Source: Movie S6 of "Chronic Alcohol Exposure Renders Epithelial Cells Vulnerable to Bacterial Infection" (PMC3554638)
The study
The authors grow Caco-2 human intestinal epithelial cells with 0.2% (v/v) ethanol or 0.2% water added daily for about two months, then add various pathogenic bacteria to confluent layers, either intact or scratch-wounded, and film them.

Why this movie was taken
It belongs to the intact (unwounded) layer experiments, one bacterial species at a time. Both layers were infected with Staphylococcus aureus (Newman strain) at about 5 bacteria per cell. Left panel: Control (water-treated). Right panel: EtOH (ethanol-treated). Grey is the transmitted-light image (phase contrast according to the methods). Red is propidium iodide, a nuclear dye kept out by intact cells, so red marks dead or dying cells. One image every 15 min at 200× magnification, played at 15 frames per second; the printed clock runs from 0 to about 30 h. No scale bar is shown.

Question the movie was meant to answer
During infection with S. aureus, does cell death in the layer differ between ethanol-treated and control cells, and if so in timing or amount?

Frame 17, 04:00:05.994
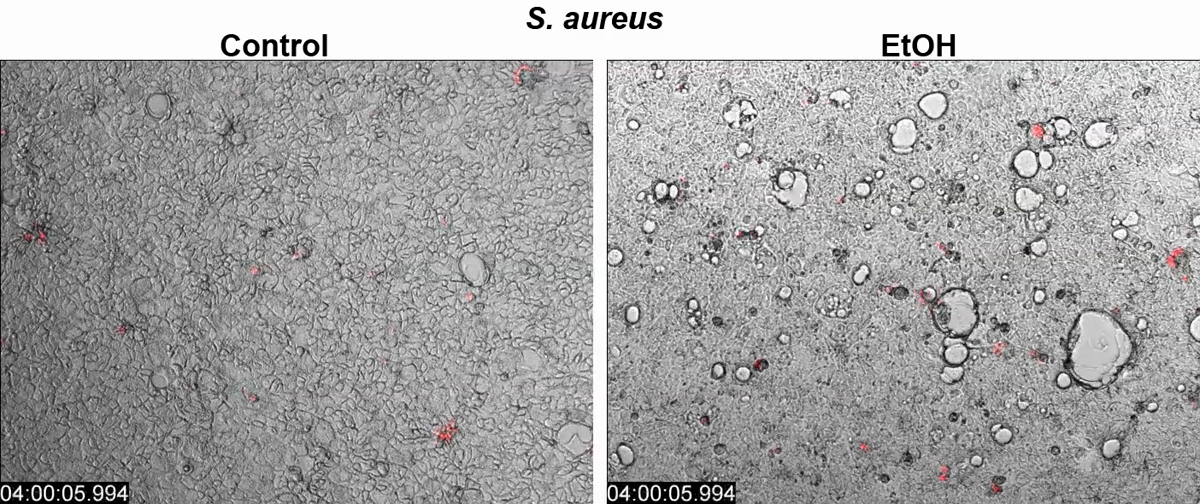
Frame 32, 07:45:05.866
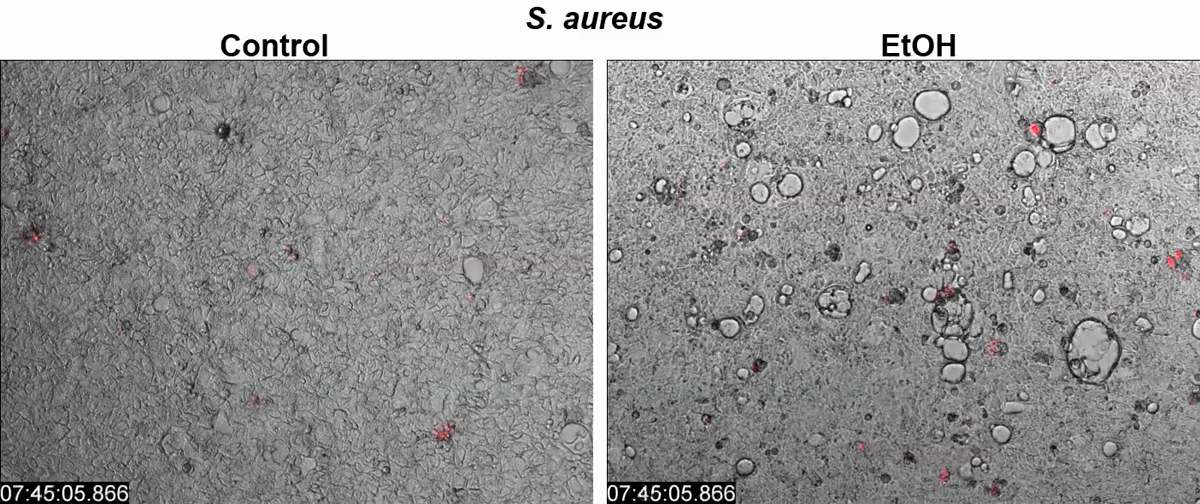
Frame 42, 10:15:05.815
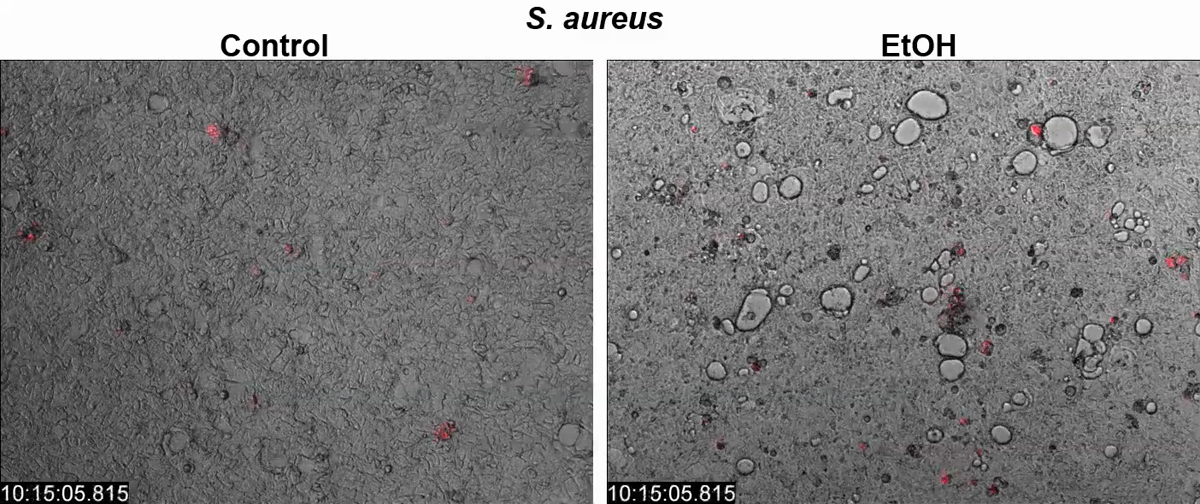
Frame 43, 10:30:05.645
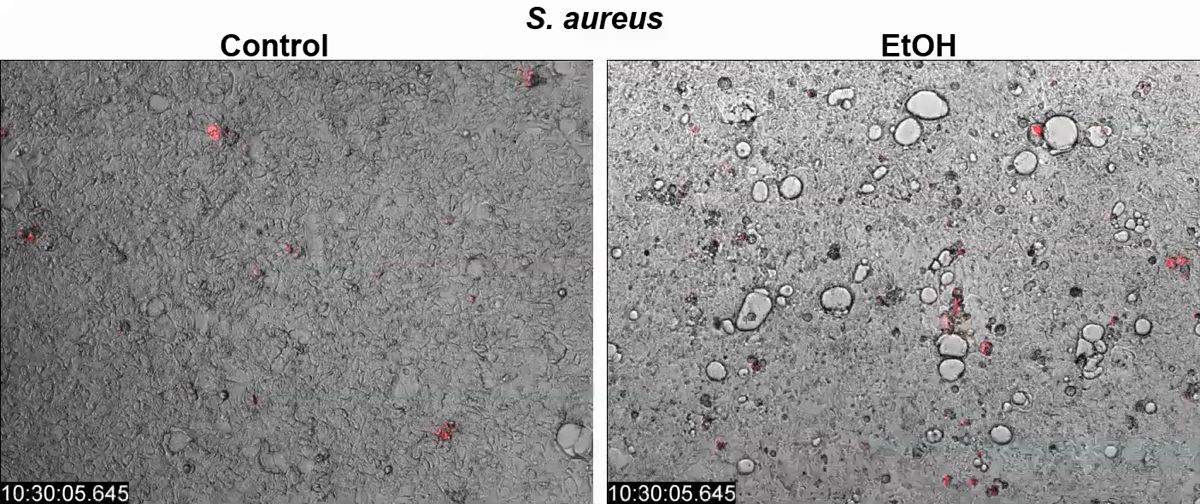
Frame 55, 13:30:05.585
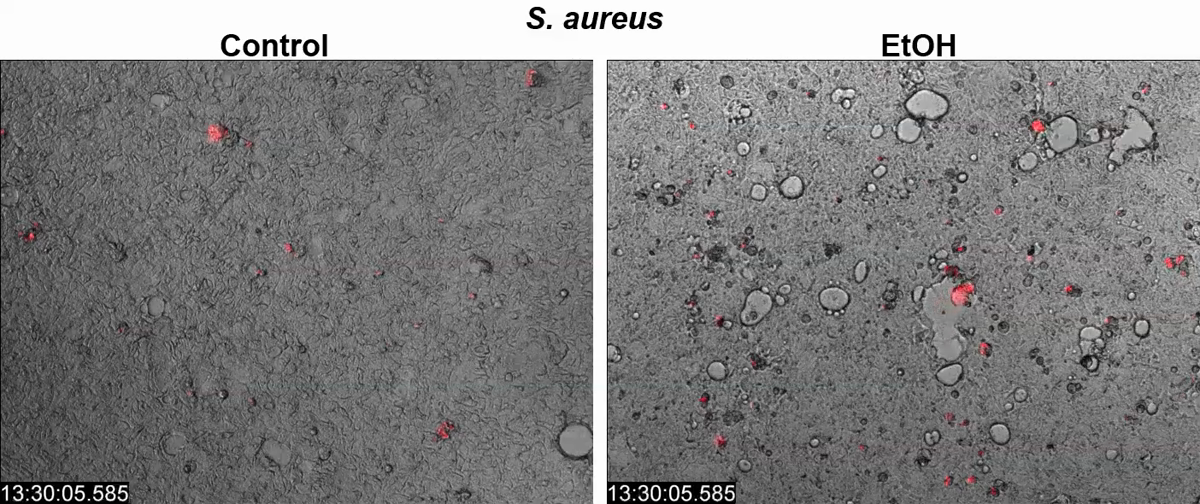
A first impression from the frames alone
Flat clearings of the late phase reopen where earlier fluid-filled spaces collapsed. Seen: at three EtOH sites a bright-rimmed space inflates, collapses into textured layer or a dark clump, and a flat-floored clearing later appears at about the same place. The ragged upper space is largely gone by about 16-17 h; a round clearing holding a stained cell is there by about 20-21 h. The far-side cavity cluster fades by about 12-13 h; a clearing is there by about 20 h 30 min. The central compartment collapses by 9 h and the breach opens there from about 11 h 30 min. The notes treat domes and clearings as separate classes. Inference: repeated lifting may strip matrix attachment or junctions, so former domes become weak points when toxin builds up. Counterexample: the largest early cavity ends as a dark clustered remnant, not an obvious clearing. Chance overlap is a real concern because EtOH cavities are numerous.

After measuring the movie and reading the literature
Do infection holes open where blisters were?
In the staph-infected gut-cell layer only two of three named holes open where a fluid blister had been, and over the whole field the match is no better than chance, but in one Listeria movie from the same paper about half of the holes in untreated cells open at earlier blister sites, more than chance gives.

The test that mattered most went against the finding. In the S. aureus movie, comparing early fluid-filled cavities with late clearings across the ethanol panel gives chance-level counts: 8 of 18 clearings touch an earlier cavity against 9.2 in shifted maps, 4 of 15 hand-marked centres against 3.4, and 1 of 12 or 4 of 22 early sites, depending on the detector, against 1.4 and 2.5. Area overlap exceeds chance mainly because of the central breach.

Confluent Caco-2 cells pump fluid beneath themselves and lift into domes (established knowledge). Of the three named sites, two hold. At the far side a cavity cluster vanishes by 13.5 h, textured layer fills the spot, and a clearing opens there from about 20.5 h. At the centre a compartment collapses into a clump that turns PI-positive, and the opening then takes in a cavity still inflated at 12 h; this is nearer to direct breach than reopening. The upper pair are about 400 px apart and do not match. The largest dome shrinks without a clearing. Drift is too small to matter.

The Listeria movie supports the idea better. In its water-treated panel, 6 of 11 early dome or pale sites end inside holes, against 1.4 expected; they occupy 5 of 9 holes. Of six sites that had closed before holes formed, three later held a hole, against 0.8 (p=0.010). In the ethanol panel 5 of 7 sites hit, but three share one large hole, so only 3 of 11 holes are involved, and hand-marked holes give 2 of 8. P. aeruginosa control is negative (2 of 12); its ethanol panel is positive overall (6 of 21, p=0.005) but not for closed sites (3 of 14, p=0.10), on patches not verified as domes. Uninfected layers dome without evident holes in the frames viewed, which I could not test formally.

What is seen is a spatial association in one movie, tested on the movie that suggested it. The cause is untested: loose attachment, stretched junctions, bacterial access, or dying-cell clumps that produce both dome and hole.

The paper shows these layers in Fig S2 and Fig 4 but measures only dye uptake and does not mention domes. The nearest opened paper shows P. aeruginosa exploiting division and extrusion sites; dome sites would be a new case of that known kind. Next step: blind scoring of replicate Listeria control movies with a basal adhesion marker.

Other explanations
1. Chance overlap in a field crowded with cavities. For S. aureus it fits the counts (8 of 18 vs 9.2; 4 of 15 vs 3.4; 1 of 12 vs 1.4). Against in Listeria control (6 of 11 vs 1.4). About 0.7 for the S. aureus sites other than the centre (the far-side match alone could be chance); 0.1 for Listeria control.

2. Direct rupture: the hole is an open dome, nothing healed or reopened. For: central site; several Listeria sites go from dome or pale space to hole without a clear interval. Against: far site has about 6 h of textured layer; 3 of 6 closed Listeria control sites later hold holes. About 0.6 as the commoner route.

3. Common cause: a dying or piled-up cell clump makes both dome and hole. For: clump precedes opening at the centre, the far side and Listeria (80,175), which had no dome. In P. aeruginosa EtOH, 3 of the 6 hits lie in one hole at a raised cell pile. Against: many domes start without a visible clump. About 0.35; overlaps with 2.

4. Local infection foci already at frame 3 (about 30 min). Domes also occur uninfected, so weak. 0.2.

5. Detector artefact: smooth, bright regions favour both maps. Local normalisation and local shifts keep the Listeria control result. 0.1.

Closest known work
Nearest opened: PMC4699652 (passages): P. aeruginosa crosses MDCK layers at natural weak points, cell division and extrusion sites, using under 5% of them, then undermines the layer. Same: infection uses pre-existing local weak points. Differs: junctional single-cell events, P. aeruginosa. Left as new: dome or pale sites as weak points, seen with Listeria in Caco-2, one movie.

PMC8402498 (passages): E. coli haemolysin gives focal leaks and cell loss in Caco-2. Same: focal holes. Differs: no dome history in the passages returned.

PMC10690596 (opened, keyword search gave no matches; abstract): cells in domes are stiffer; no infection.

Abstract only: PMC7259691 (S. aureus alpha-toxin gaps); PMC2869327 (Listeria enters at extrusion sites).

Nine of ten searches used; openly licensed titles and abstracts only.

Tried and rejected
Rejected: the upper ragged space becoming the round clearing; S. aureus hit counts beating shuffled maps (five count tests, none p<0.05); ethanol being required (clearest effect is in water-treated Listeria control).
Failed or replaced: first cavity detector missed most domes, replaced; r0 row of a check invalid (map covered everything); 116-127 px drift value in a check is a failed long-range correlation; un-normalised smoothness map noisy, its earlier counts not used.
Missing: blind human annotation; replicate movies; z-position or adhesion labels; formal uninfected test (detector marks domes as holes there). In Movie S2 EtOH one early site (1145,192) lies under a later dome, so site recurrence can occur without infection.
Caveat: several shifted-map tests and thresholds were tried and no correction was made; the Listeria hypothesis was formed on the same movie it was tested on.

